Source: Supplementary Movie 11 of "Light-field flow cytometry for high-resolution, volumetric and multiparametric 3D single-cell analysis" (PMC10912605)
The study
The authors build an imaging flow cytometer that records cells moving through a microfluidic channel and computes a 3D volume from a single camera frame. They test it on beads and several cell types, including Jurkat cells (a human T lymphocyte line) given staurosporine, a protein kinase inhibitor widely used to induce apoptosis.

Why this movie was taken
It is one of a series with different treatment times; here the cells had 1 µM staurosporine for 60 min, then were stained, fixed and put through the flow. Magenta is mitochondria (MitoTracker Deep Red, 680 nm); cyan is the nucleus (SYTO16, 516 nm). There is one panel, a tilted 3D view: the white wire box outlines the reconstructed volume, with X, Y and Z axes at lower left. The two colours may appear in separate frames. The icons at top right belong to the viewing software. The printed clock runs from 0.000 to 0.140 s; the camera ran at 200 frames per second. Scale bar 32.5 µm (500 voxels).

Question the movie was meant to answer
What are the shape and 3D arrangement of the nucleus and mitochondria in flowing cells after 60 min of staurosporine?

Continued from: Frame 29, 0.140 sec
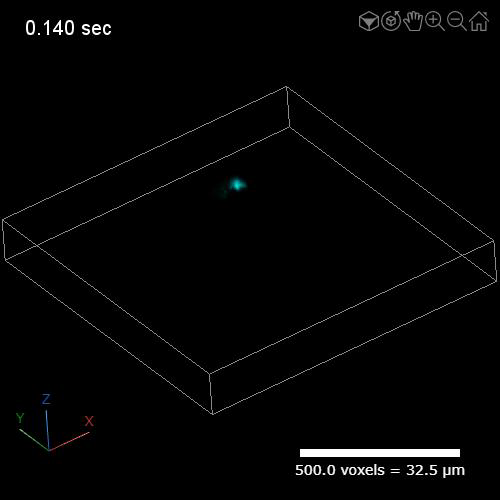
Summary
Staurosporine inhibits many kinases. In other work this activates BAX and BAK, which release cytochrome c from mitochondria; caspases then drive chromatin condensation and nuclear break-up. These cells were fixed after 60 min, so the frames show different cells, or different views of one carried by flow, not apoptosis advancing.

Mitochondria ranged from broad, clumpy layers or shells (0.000, 0.015 s) to one-sided clusters (0.030, 0.105 s) and narrow rings (0.040, 0.125 s). Nuclei ranged from a smooth oval about 9 µm across (0.020 s), through large bodies with uneven rims (0.060, 0.100, 0.110 s), to split or compact DNA (0.005, 0.035, 0.045, 0.135, 0.140 s). The file runs on to 0.205 s with the same range. This spread could mean cells entering apoptosis at different times, but the paper's untreated movie shows nearly the same range. MitoTracker signal suggests that some mitochondria kept membrane potential until staining, but does not exclude cytochrome c release.

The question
The movie answers this partly. It shows the range of shapes: mitochondria as layers or shells (0.000, 0.015 s), caps or clusters (0.030, 0.075, 0.105 s), and DNA as large ovals (0.020, 0.100, 0.110 s) or small dense pieces (0.035, 0.140 s). It does not securely show their 3D arrangement within one cell, because each frame carries one stain. Objects that advance along X at a steady Y while the stain alternates are probably one cell: 0.015–0.025 s (shell, oval nucleus, strip) and 0.030–0.045 s (cap, split DNA, ring, split DNA). Yet the apparent shape changes within such lanes, in untreated cells too, so single views are unreliable. Second tiers below nuclei also occur untreated and are probably axial artefacts.

Against the untreated movie, the effect at 60 min is small: the brightest DNA body is under 5 µm long in 9 of 22 nuclear frames (7 of 21 untreated), and the brightest mitochondrial body in 8 of 20 (4 of 21 untreated). At 300 min these rise to 12 of 20 and 16 of 19. Frames are not independent cells, so these counts are only a guide.

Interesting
1. Small, dense DNA bodies are present at 60 min (0.035, 0.140 s), although in a staurosporine-treated B-cell lymphoma line caspase-3 rose only after 2 h or more and DNA fragmentation after 3 h or more (PMC3901126). Untreated cells show such bodies too, so they may be partial views, debris or spontaneous death. Confidence that the drug caused them is low. Compare untreated and caspase-inhibited (zVAD-fmk) samples with cleaved caspase-3 staining.

2. Mitochondria may compact more than nuclei over the treatment series: the median length of the brightest mitochondrial body falls from about 8 µm untreated to 6 µm here and 3 µm at 300 min, against 6, 5.5 and 4 µm for DNA. The 30-min movie (about 5 µm) breaks a smooth trend, and falling MitoTracker uptake could mimic shrinkage. Confidence is low. Count many cells, with a potential-independent mitochondrial marker.

3. MitoTracker-positive mitochondria may share a cell with compact DNA, set about 4 µm to one side (0.030–0.045 s). If the DNA is truly condensed, some potential persisted late into death, or staining preceded its loss. Confidence is moderate for the pairing and low for apoptosis. Image TMRM, cytochrome c–GFP and DNA together in live single cells, with FCCP as a depolarised control.

